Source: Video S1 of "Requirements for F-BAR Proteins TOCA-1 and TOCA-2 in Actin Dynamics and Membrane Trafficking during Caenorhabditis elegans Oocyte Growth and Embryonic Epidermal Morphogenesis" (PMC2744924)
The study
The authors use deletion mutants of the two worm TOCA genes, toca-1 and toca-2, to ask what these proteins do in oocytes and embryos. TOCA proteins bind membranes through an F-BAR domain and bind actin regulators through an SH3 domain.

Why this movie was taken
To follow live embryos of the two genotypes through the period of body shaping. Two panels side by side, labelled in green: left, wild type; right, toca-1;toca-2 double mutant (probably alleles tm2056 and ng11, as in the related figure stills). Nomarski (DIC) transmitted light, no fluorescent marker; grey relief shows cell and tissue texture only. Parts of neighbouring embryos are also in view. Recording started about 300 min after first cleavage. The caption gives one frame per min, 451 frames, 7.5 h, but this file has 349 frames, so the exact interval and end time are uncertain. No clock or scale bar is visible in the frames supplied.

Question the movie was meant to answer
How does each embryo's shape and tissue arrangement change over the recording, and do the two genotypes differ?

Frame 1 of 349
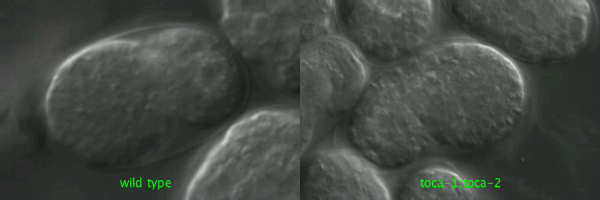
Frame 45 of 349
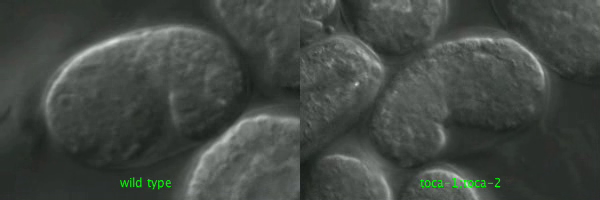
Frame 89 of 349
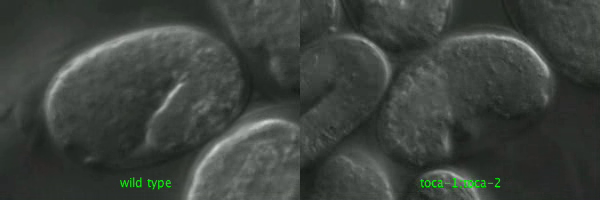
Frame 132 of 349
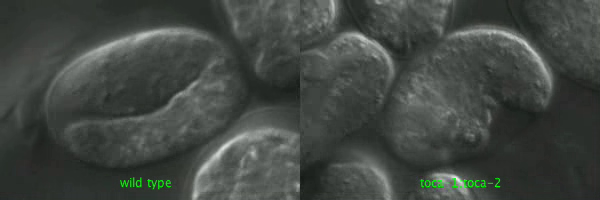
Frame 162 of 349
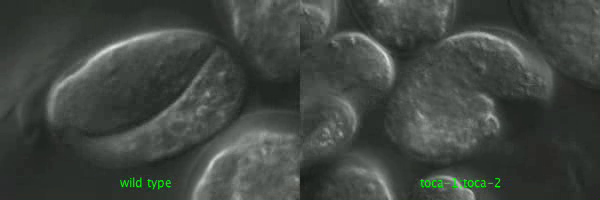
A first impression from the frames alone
Tissue escapes in two episodes at two neighbouring ventral sites, the first at the comma stage. Seen: a small rounded mass lies in the cleft by frame 60, while the embryo is still a comma. A second, ragged cluster bulges from the tail-side lobe at about frames 114-130. Known: epidermal tension rises as elongation proceeds. Inference: the first escape comes so early that an opening never sealed, or a very weak seam, is likelier than late rupture. The second may be the gap lengthening backwards as tension rises, so one embryo could show failed closure and later tearing in sequence. The second cluster could also be the first one shifted or returned to focus.

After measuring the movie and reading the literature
Worm embryo spills cells, then spills more nearby
In the one worm embryo lacking both TOCA genes that can be followed, a small ball of tissue pushes out of the belly-side fold at the comma stage, and about 60 frames later a second clump appears next to it towards the tail while the first is still there, perhaps through one gap that keeps widening.

The worm epidermis spreads from the back to the belly, seals along the midline, and then squeezes the embryo long. If it does not seal, internal tissue is pushed out. The finding says this happens twice at neighbouring sites and suggests failed closure followed by tearing.

First, what cannot be tested: there is no junction marker, z-stack or second movie. The count is 1 of 1 side-on double-mutant embryos; the one wild type shows nothing like it. Mutant neighbours are too cropped to count.

The observation holds for this embryo. The belly-side outline looks smooth through frame 50; a bump at 52-55 becomes a round body by 57-58. Changed area rises from 0 px at frame 50 to 109 at 55 and 346 at 70, with 0 in a blank control. The tail does shift or refocus at 55-56, but growth began earlier. The mass blurs at 78-100 and can be followed onward, with a weak track at 78-86. On the tail-lobe face a dark spot at 111-117 precedes a ragged cluster at 118-121. Both masses are then visible together, so one did not become the other. Another bulge soon fills the interval.

Two sites are well supported; two episodes are less so. The second mass jumps from 33 to 197 px at 117-118, while several other regions also show movement or refocus, and the tail edge had been blurred beforehand. It may have emerged out of plane. Its first-visible frame is a latest estimate.

I favour one opening that empties progressively towards the tail, about 60%. The intermediate bulge, the later collapse, and failed enclosure in other mutant embryos fit. A posterior seam that sealed and later tore is possible, but no image shows it sealed. Timing alone cannot decide: in another mutant, leading cells reached the midline without making stable junctions, and organs came out once elongation began.

The source paper already pictures most of this. Fig 5B marks extruding gut cells: a round mass in the cleft, later a two-lobed protrusion, probably in the same embryo mirrored (by eye). Its text reports failed enclosure. Figs 6, S2, S5 and S6 do not give a two-site order. Related extrusion is known in srgp-1, plc-1 and aptf-2 mutants. What is left is the order and coexistence of two masses in one embryo, a small refinement of a known defect.

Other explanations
1. B was already bulging out of plane and came into view by rotation or refocus; one broad extrusion, no true second episode (about 25%). For: texture loss, blurred tail edge, and movement in several regions around B's onset. Against: dark precursor at 111-117; B then enlarges and persists.
2. An unsealed cleft first, then a sealed posterior seam tears: two mechanisms (about 12%). For: a delay of about 60 frames. Against: nothing shows the posterior seam ever sealed.
3. A is a shed or dying cell unrelated to the opening (about 2%). For: small and round at first. Against: it grows over about 20 frames and Fig 5B labels a matching mass extruding gut cells.
4. B is A displaced (about 1%). Against: both in the same frames.

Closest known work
Nearest: PMC2744924 (source, opened): same kind of embryo, probably the same one, with the cleft mass and later protrusion both pictured. Left as new: only the frame-by-frame order and the coexistence of the two masses in one embryo.
PMC10016700 (passages opened): srgp-1 null embryos, 11.1% fail to close the ventral cleft and endoderm is extruded during attempted enclosure and elongation; different gene and an earlier primary defect.
PMC2045632 (passages opened): of 15 unc-34 hmp-1(fe4) embryos that failed, 11 enclosed partly and extruded organs once elongation began, although leading cells reached the midline; so early escape does not tell no contact from weak seam.
PMC2274882 (passages opened): plc-1 embryos with anterior or posterior rupture, illustrated in different embryos.
PMC4866721 (passages opened): aptf-2 embryos leak internal tissue through a ventral gap.
No sequential two-site rupture was found in these passages.

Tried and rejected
A as drift or repeated frames: rejected. A as only a refocus at 55-56: rejected, growth starts at 52. B as A moved: rejected. B as only a refocus: not excluded. A replaced by another mass while blurred: not favoured, but the track is weak at 78-86. Large-region texture as a measure of B: unreliable before frame 85. Neighbours as repeats: unusable. One screen paper had no matching passage, a review matched only in its reference list, and two more searches found no sequential two-site rupture.

